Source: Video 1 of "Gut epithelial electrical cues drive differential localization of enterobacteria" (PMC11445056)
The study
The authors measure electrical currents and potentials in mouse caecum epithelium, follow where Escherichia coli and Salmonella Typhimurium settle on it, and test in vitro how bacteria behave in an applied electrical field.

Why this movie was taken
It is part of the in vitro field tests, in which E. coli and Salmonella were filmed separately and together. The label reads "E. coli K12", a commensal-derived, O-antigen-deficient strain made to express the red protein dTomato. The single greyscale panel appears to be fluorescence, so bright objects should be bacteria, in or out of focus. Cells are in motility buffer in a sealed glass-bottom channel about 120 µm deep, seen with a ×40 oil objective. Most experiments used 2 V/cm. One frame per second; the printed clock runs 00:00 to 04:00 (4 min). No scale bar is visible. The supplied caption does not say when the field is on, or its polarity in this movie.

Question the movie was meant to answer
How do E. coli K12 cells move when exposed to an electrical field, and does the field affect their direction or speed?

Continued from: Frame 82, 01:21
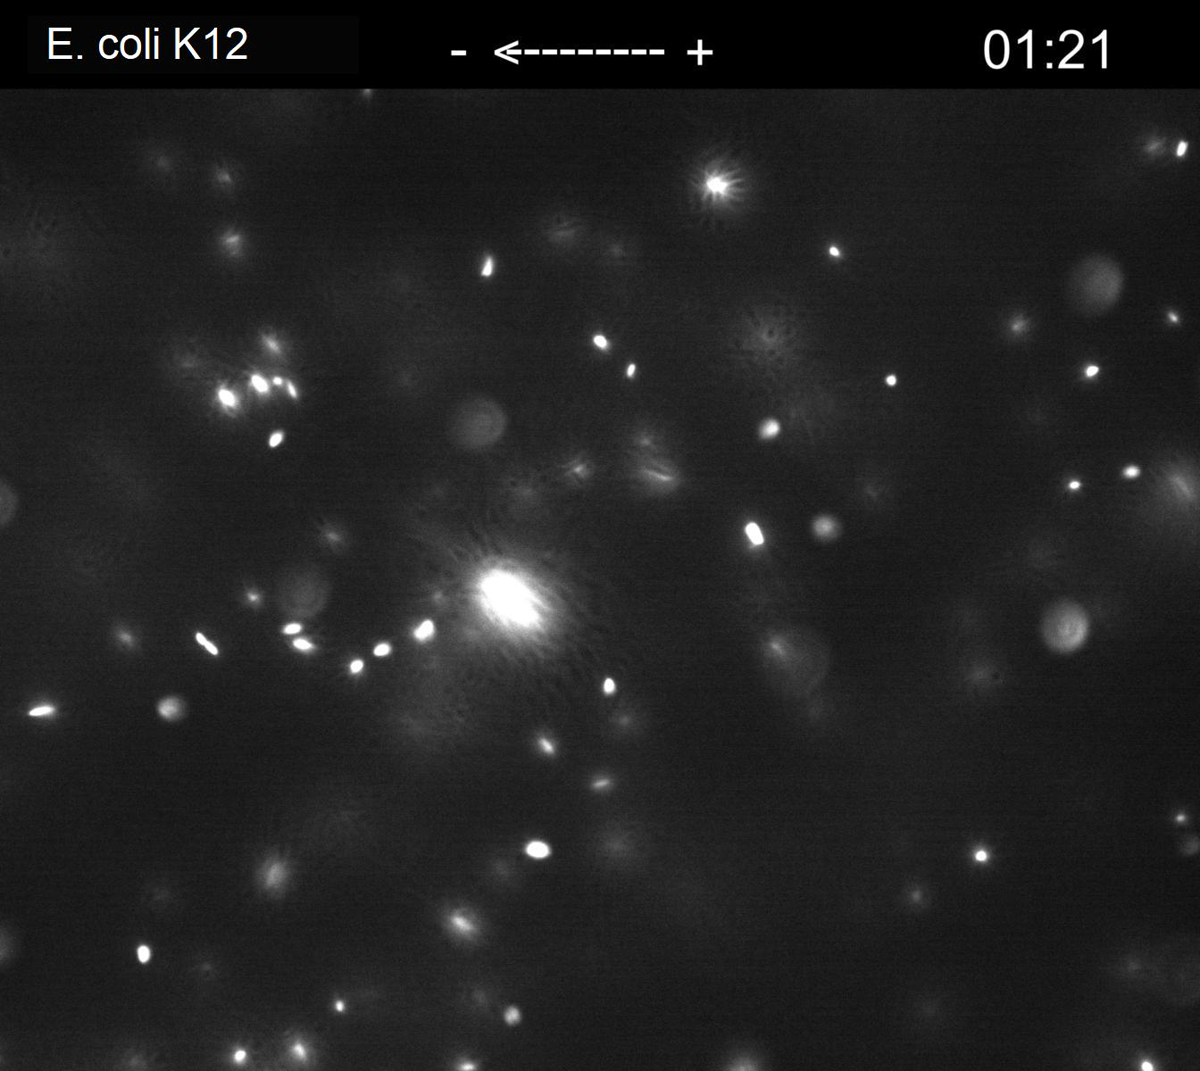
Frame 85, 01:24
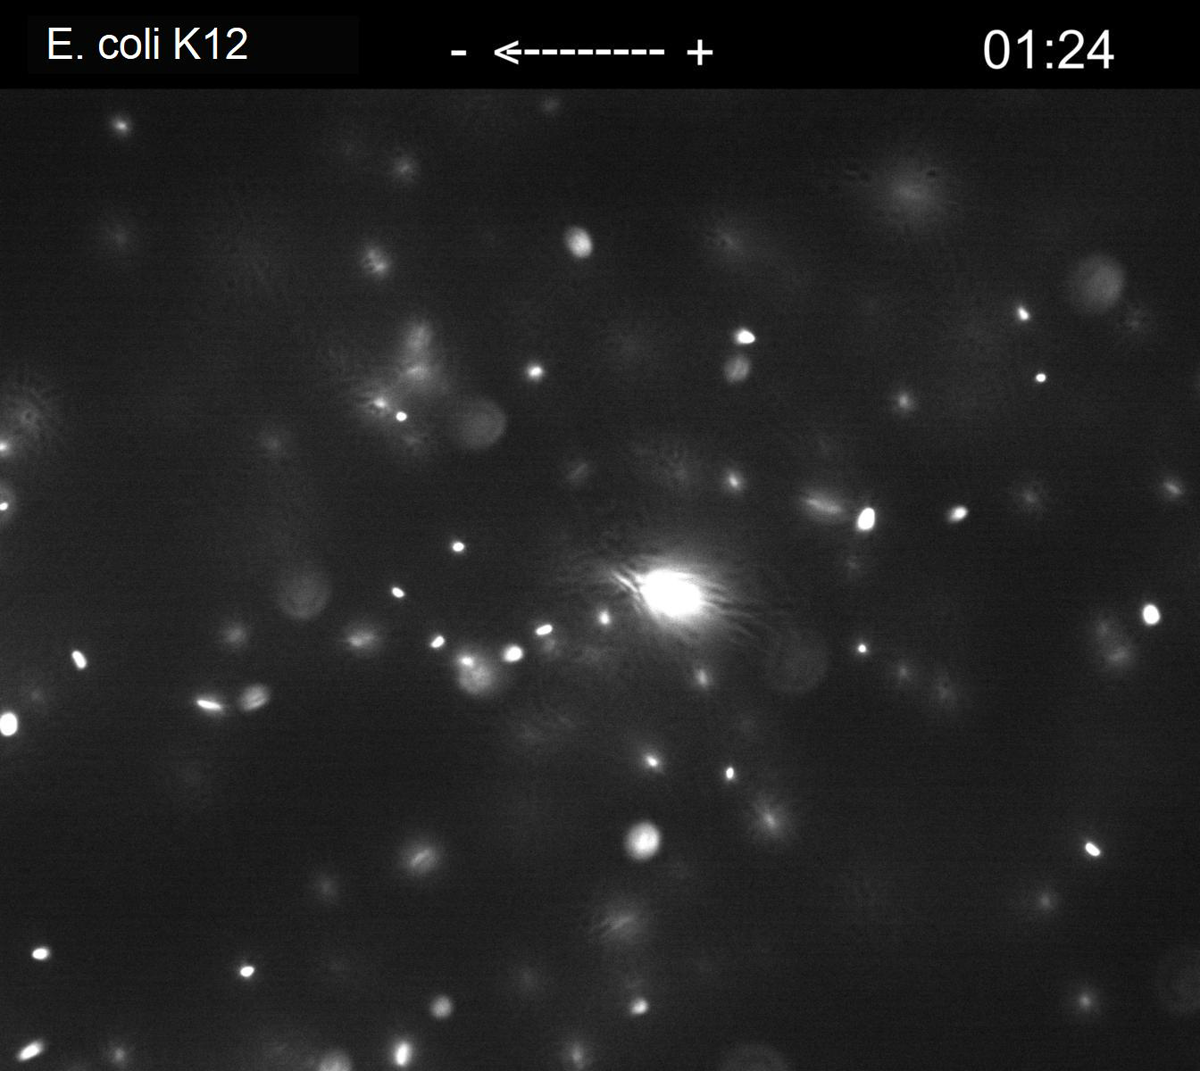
The K12 population is still carried toward the positive electrode, with no reversal or shared alignment, and slowing near one side of the focal plane now looks clearer than my last note allowed. The free cells blurred into discs, like those fixed on glass, advance least, about one body length per second. Two slow discs speed up as they sharpen, while a sharp cell in the lower middle slows after swelling into a disc. Single pairs can differ nearly threefold, but on average fringed, blurred cells are only about a tenth faster than sharp ones. One small disc broadens and sharpens without clearly slowing, so the trend is not exact.

Fluid near negatively charged glass normally flows toward the negative electrode, opposing electrophoresis, while the return flow deeper in adds to it. That would produce a steep drop close to the glass and a weaker gradient farther in.

The large body keeps pace with many single rods. Beside it, a string of separate cells changes spacing and tilt yet travels together, as passive carriage with Brownian rotation would predict.

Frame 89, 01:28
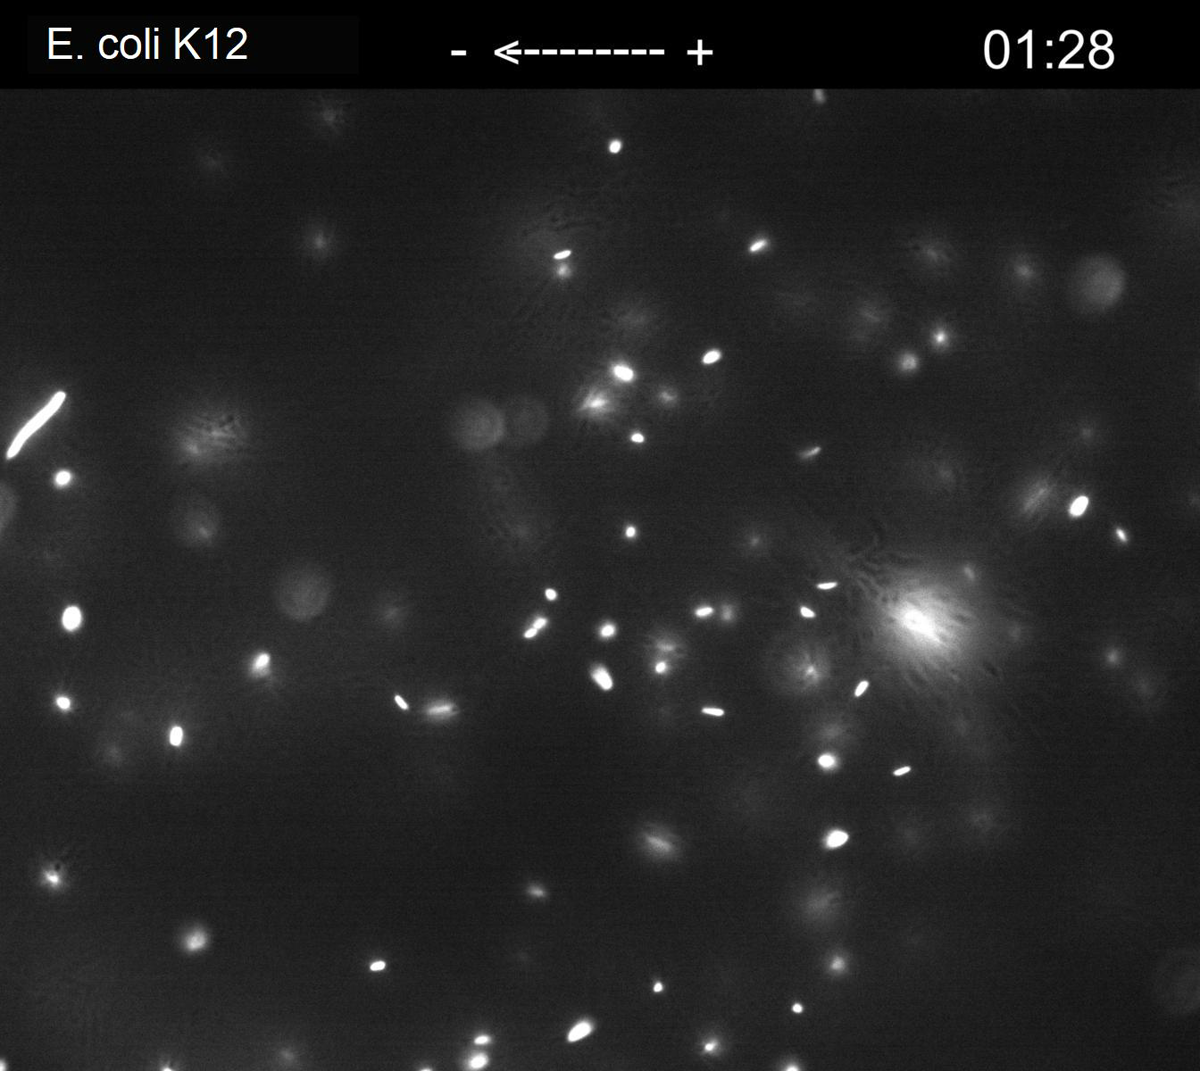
The K12 population is still carried toward the positive electrode at about two body lengths per second, with no reversal and no adaptation after some 20 s of transport. Shear with depth gets its clearest support yet. Two disc-like cells accelerate severalfold and noticeably, respectively, as they sharpen into rods. On the negative side, a fringed, blurred cell slows as it comes into focus. Near it, a rod draws level with a disc-like cell and appears to overtake it, though their overlap leaves some doubt about which is which. Cells held on glass stay fixed.

Swimming would not predict speed tied so consistently to depth; electro-osmotic flow added to electrophoresis would.

A long filament enters from the negative side lying oblique to the field, and the rods still share no axis. The large body keeps a steady pace while dimming and spreading, probably as it drifts out of focus.

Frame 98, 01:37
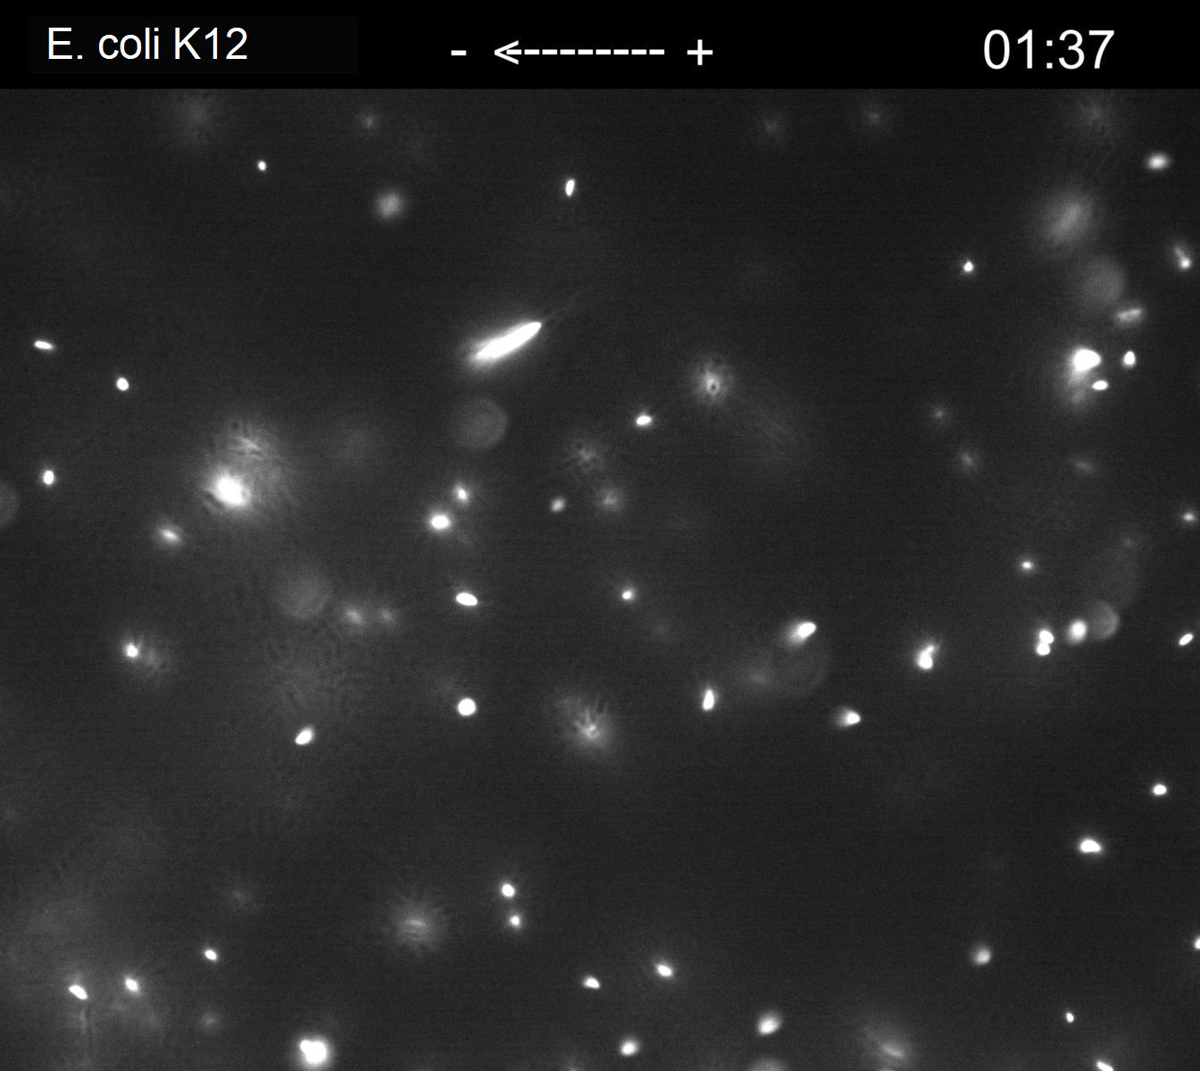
The K12 population keeps moving toward the positive electrode at an unchanged pace, about two body lengths per second. There is no reversal after roughly 30 s of transport, so the cells give no sign of adapting. The long filament, a single rod and a new bright body, probably a clump, arriving from the negative side all cover nearly the same distance per second, as electrophoresis or bulk flow would predict. The first large body has left on the positive side.

The filament turns partway toward the field axis early on, then holds its slant and also drifts sideways, in the direction of its tilt. A nearby rod hardly shares this drift, so uneven drag along the filament's body, or weak residual swimming, probably adds to the passive motion.

Shear with depth persists: a disc-like cell in the lower middle creeps at first, then speeds up roughly twofold as it sharpens. Cells held on glass remain fixed.

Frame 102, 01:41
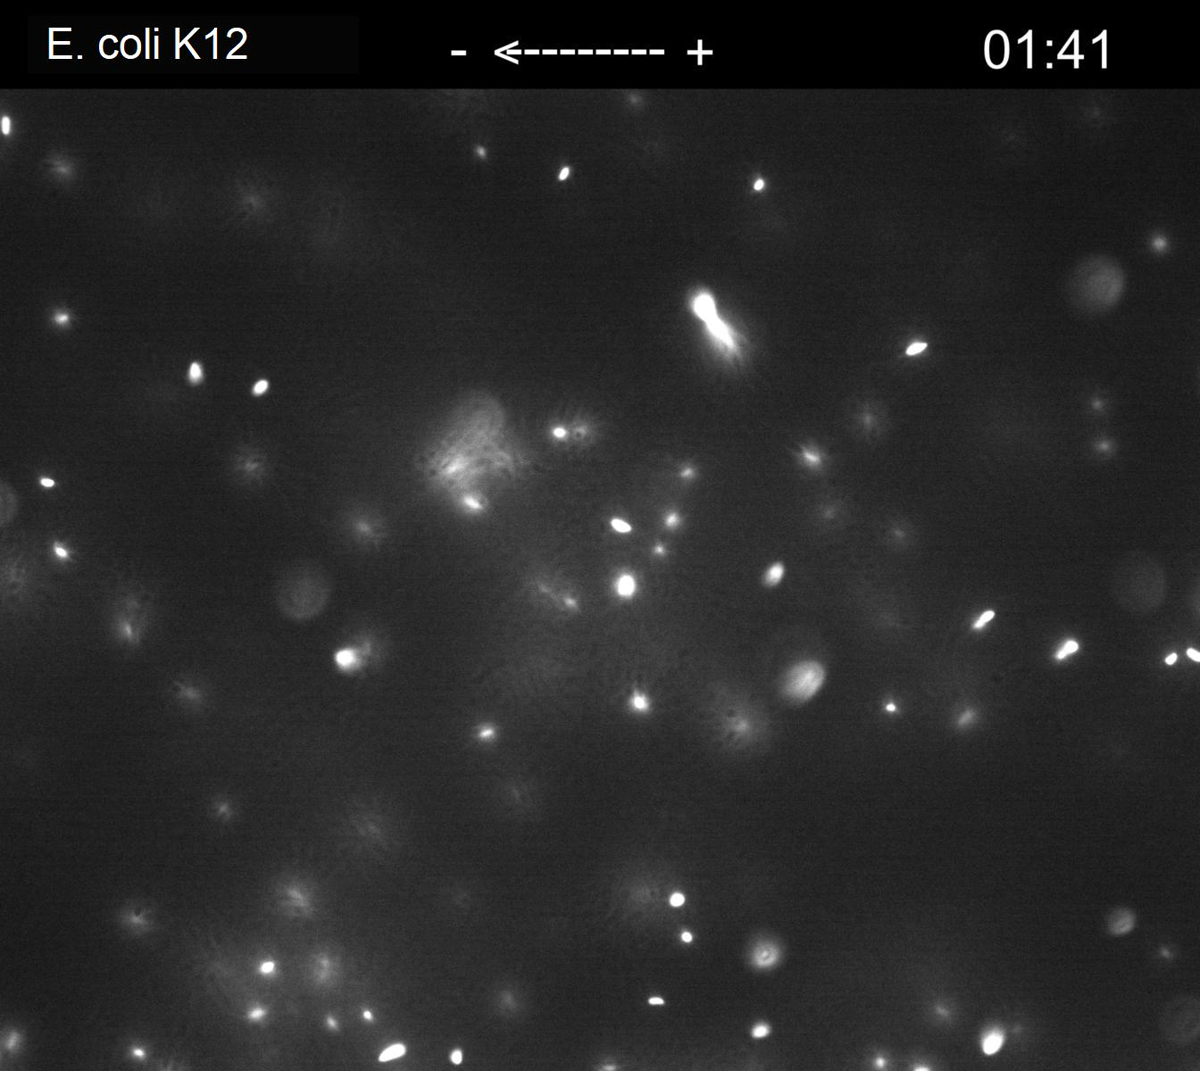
The K12 population is still carried toward the positive electrode, mostly at about two body lengths per second, with no reversal or adaptation. The clearest event is the long filament turning over. Its slant steepens, it looks shortest at 01:40, and by 01:41 it leans the opposite way.

The shortening means it probably swung through a steep tilt in depth. Fluid moving at different speeds at its two ends would flip a long, stiff body this way. Brownian rotation or weak flagellar thrust could have helped. Meanwhile its advance per second falls by about 40 per cent as its leading end blurs, perhaps because it is entering slower fluid, or simply because its visible centre shifts as it flips.

The bright clump spreads out of focus yet outpaces many sharp single rods, while one fringed cell below it lags. Blur is therefore only a rough guide to depth and speed. Disc-like cells on glass remain fixed as the clump drifts over one.

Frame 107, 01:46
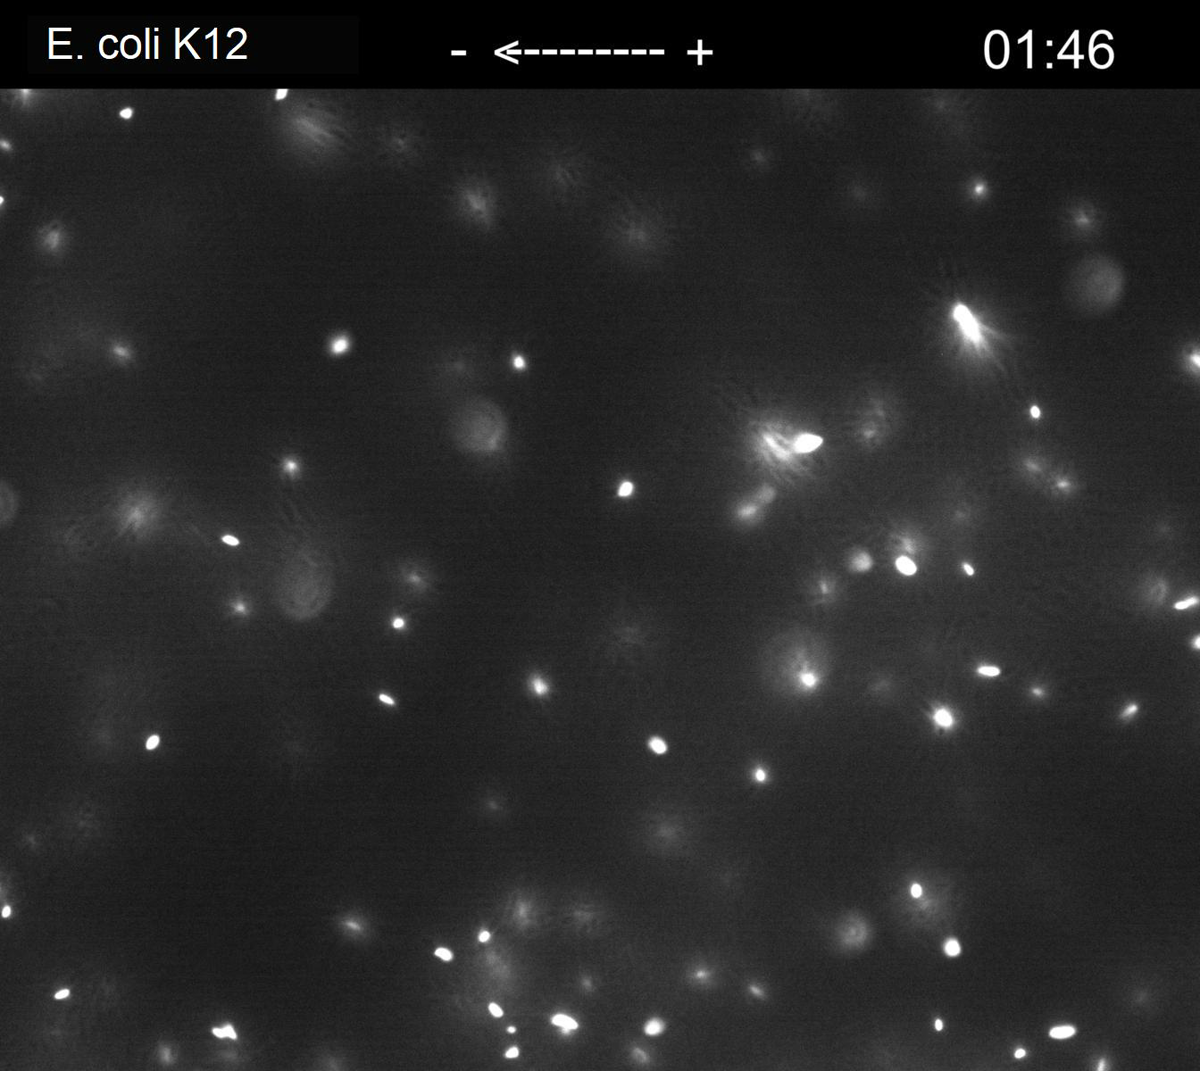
The K12 population is still carried toward the positive electrode at about two body lengths per second, with no reversal or shared alignment about 40 s after transport began. Two central cells show the depth gradient from opposite sides: a disc-like cell roughly doubles its pace as it sharpens into a rod, while a fringed cell just below it slows as it comes into focus. Electro-osmotic shear added to electrophoresis predicts both. One small cell blurs into a disc without slowing, so other differences must contribute. Cells held on glass stay fixed.

The filament regains its full pace by 01:42, which suggests that its slowing was brief and tied to the flip. It keeps turning: it extends again by 01:43, then looks shorter and lies nearly across the field at 01:45, before leaning again. Its advance meanwhile falls by about a third, perhaps because it tilts into slower fluid.

The clump now resolves into a sharp rod leading a blurred mass. They travel together throughout, so the rod is probably attached, though a close neighbour carried at the same speed would look similar.

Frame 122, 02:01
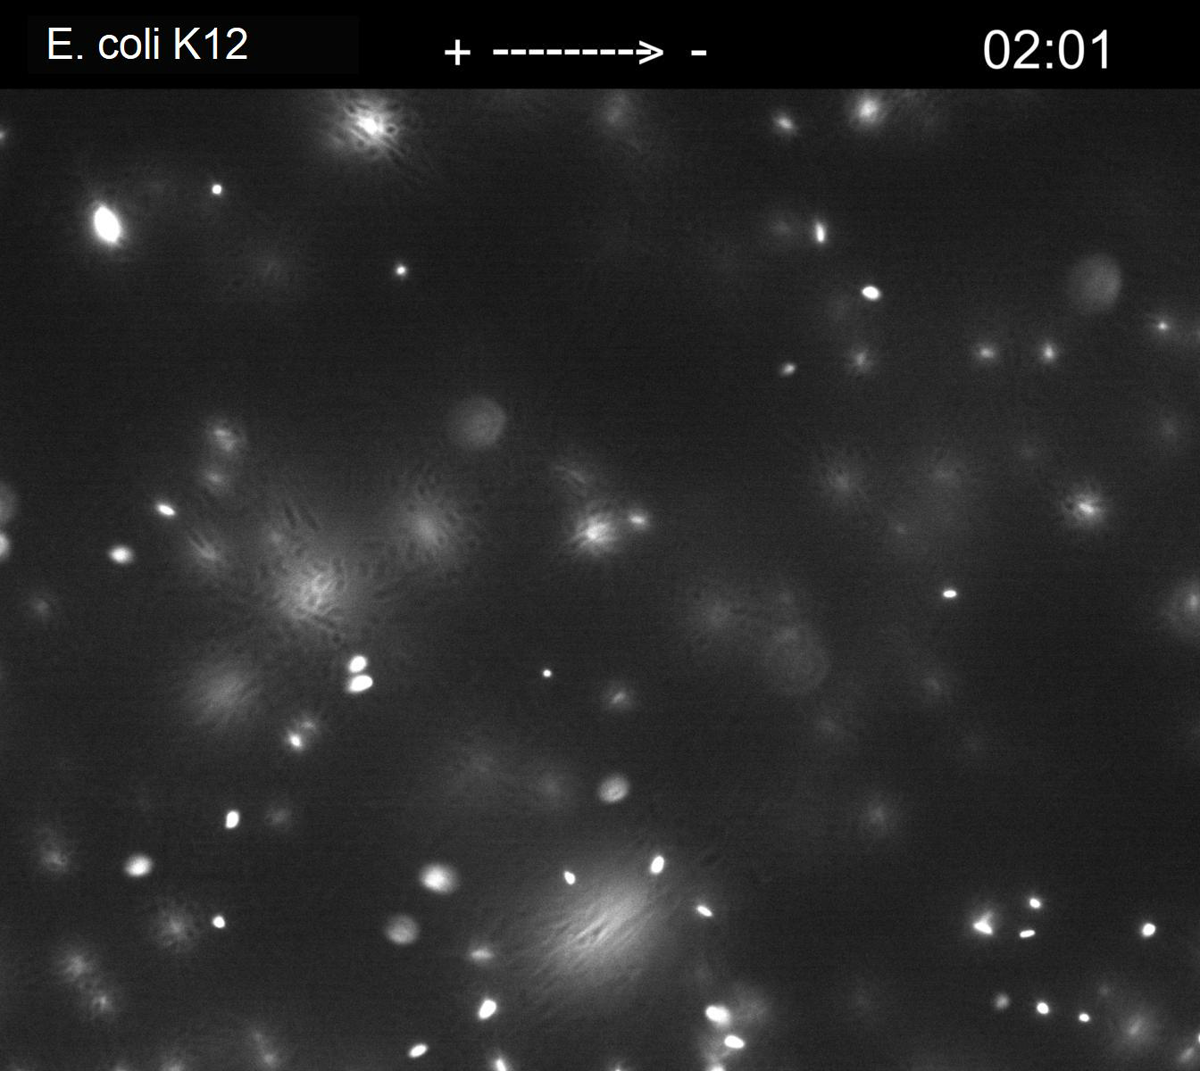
The K12 population is still carried toward the former positive electrode, at about two body lengths per second up to 02:01, the moment when the polarity marker flips. All this movement belongs to the old polarity, so it says nothing about resistance to the new one. Drag stops bodies this small almost at once, and flow should reverse within a fraction of a second, so any response to a real switch should be immediate.

A huge out-of-focus body, probably a large clump, entered by 01:51 and travels slightly faster than a sharp single rod above it. That fits a position in faster fluid at another depth. Two sharp rods draw side by side as the trailing one catches up, so unequal transport can create close pairs.

Cells on glass remain fixed, including a broad, faint disc near the centre that has held its place since about 01:09 while free cells streamed past. Nearly a minute of transport has not moved these cells, so they are more firmly held than the one that broke away at the start.

